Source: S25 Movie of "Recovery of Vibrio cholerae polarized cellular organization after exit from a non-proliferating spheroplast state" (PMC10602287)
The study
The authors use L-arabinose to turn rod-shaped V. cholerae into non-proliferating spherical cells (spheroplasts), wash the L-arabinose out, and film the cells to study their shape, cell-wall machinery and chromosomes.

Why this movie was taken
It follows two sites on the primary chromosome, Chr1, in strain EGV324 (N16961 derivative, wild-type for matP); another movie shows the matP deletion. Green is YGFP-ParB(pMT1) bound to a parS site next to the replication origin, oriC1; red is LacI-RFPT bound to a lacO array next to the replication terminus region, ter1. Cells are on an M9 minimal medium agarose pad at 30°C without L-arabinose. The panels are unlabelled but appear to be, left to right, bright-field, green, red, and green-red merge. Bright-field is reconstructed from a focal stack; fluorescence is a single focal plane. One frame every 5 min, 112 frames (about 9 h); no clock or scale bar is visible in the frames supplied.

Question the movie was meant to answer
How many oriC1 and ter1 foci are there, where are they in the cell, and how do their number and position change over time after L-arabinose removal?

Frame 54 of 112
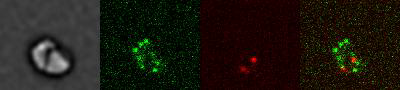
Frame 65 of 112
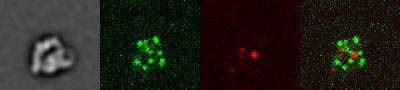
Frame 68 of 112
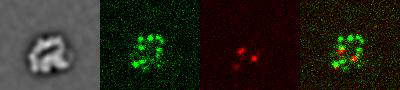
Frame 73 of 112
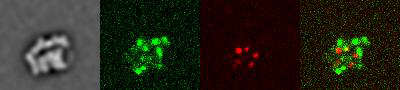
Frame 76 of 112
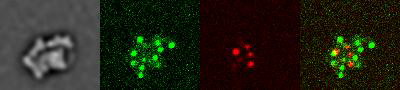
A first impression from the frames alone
Daughters may stay confined in one shared outer envelope for hours after their cytoplasms separate. Seen: parts separated by a cleft from frame 54 stay packed in one compact outline. Ends that parted at frame 77 are pressed together again by frame 80. The outer rod curves around the dark pocket as if following a boundary, and a faint rim is visible beside the lobe in several frames. An end first stands clear as a straight upright rod at frame 102 and lengthens quickly. Known (background notes): companion cells with labelled periplasm show a swollen periplasm under a stretched outer membrane. Inference: the inner cell bodies may divide before the outer membrane does, leaving several cytoplasms in one periplasm, with curved rods moulded by it and released later. Simple adhesion or crowding on the agarose could give the same packing.

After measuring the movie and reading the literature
Packed daughter cells; a shared envelope is unproven
A recovering cholera-bacterium sphere stays bunched as it divides, but the pale ring lies beside one body only, and in the one comparable cell with a labelled periplasm (1 of 1) the two halves stopped sharing periplasm over about 30 minutes while still side by side.

A wall-depleted V. cholerae sphere is rebuilding rods on agarose. The first reader proposed that its daughters stay for hours inside one outer membrane, which holds and bends them. The direct tests, an outer-membrane label and periplasmic exchange in this cell, cannot be run. The nearest proxy came out against the idea in 1 of 1 cell.

Much of what was seen is real. The arch-lobe link collapses between frames 51 and 57; the arch parts at 77, closes by 81 and stays open from 85. A thin pale rim borders a dark pocket right of the lobe, clearest at frames 62-76. A straight rod emerges at about frame 102. But the outline is not compact: solidity falls from 0.71 to 0.48 by frame 78 and 0.29 at the end, with notches and projecting tips. A second ring appears only beside the lobe. Full separation at frame 54 is doubtful, since the link recovers to 0.48 by frame 70. The pocket is no darker than ordinary halo, so it proves little alone; and a tight or expanding membrane would escape all these tests.

In 4 of 4 labelled movies opened, a one-sided space fills with periplasmic red, expelled as vesicles in three. Not every dark gap is periplasm: of two measured in S1, one is red and one is not. S5, with failed engulfment, takes the same packed two-body shape. Red is equal in both bodies at frames 90-92; the left/right ratio then drops to 0.41 by 95 and 0.26 by 98, and stays low while they sit side by side. The left is no longer refilled from the right's reservoir. Against this reading, a partial cleft had been visible since about frame 86 with red still equal, the cleft's own red cannot be separated from blur, and bleaching may speed the loss. It is one cell of another strain.

The favoured account, inferred, is growth and branching of packed cells around a leftover periplasmic blister. What holds them together was not tested. A blister briefly shared by the lobe and the arm growing along its rim is not excluded.

The paper reports bulges, vesicles, branching and odd early divisions, and shows this cell in Fig 5A only to count foci; it does not discuss shared envelopes. The general idea is in print for E. coli, where cytoplasm divided inside an intact outer membrane (PMC7991099). Nothing new is demonstrated here.

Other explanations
1. One outer membrane round all daughters for hours (the reader's claim): about 7%. For: packing, rim, curved rods, published precedent in other bacteria; partial cleft with shared red for about 30 min in S5. Against: ring local only, notched projecting outline, disconnection in 1 of 1 testable cell. Untested here.
2. A blister briefly shared by the lobe and the neighbouring arm, or moulding that arm, frames 70-86: about 8%. For: the arm grows where the rim was. Against: growth along the outside of a vesicle looks the same; S1 progeny grow round an expelled vesicle.
3. Bodies not fully divided, still bridged or branched: about 5% as the sole cause of packing, probably a contributor. For: arch-lobe link rises to 0.48 by frame 70; ftsZ84 cells become one branched body, per the paper. Against: arch top opens lastingly by frame 85.
4. Bright-field halo: can explain dark clefts and pocket darkness (halo as dark as pocket); less easily the curved pale line at frames 62-76.
5. Re-pressing at frames 77-81 by a membrane: growth or rotation of newly parted rods explains it as well; they part again by frame 85. Not distinguished directly.

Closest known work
PMC7991099 (E. coli L-form reversion; passages opened), nearest: after cefsulodin removal at 1.1 um ceiling, large spheres with vast periplasm had their cytoplasm divide into small ovoid portions 'while the outer membrane remained intact'. Same as the claim; differs in species, treatment and microfluidic setting.
PMC5487896 (Thermosipho globiformans, progeny in the periplasm; title and abstract opening only): several cells inside one ballooned outer membrane; distant thermophile.
PMC5533458 (E. coli NlpD; passages opened): mutant chains joined by shared septal wall and partly constricted outer membrane.
PMC10602287 (source; opened): periplasmic engulfment and vesicles in these cells, no shared-envelope claim.
Left as new: nothing demonstrated; a V. cholerae case would be new but is not supported here.

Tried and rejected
Convexity: outline not convex. Polar unwrap for a cluster-wide ring: the same display shows the local ring and no other, but a tight membrane would be missed. Fixed-hull containment: outgrown, though this cannot refute an expanding membrane. First S1 gap coordinates were misplaced, corrected in a check: two gaps at one frame, red 171 (vesicle) and 12. Red in S5 cleft not separable from blur. S1 and S3 cell red falls to 3-10 after expulsion, so they cannot test a thin shared periplasm. S4, S6 and S21 movies not opened.

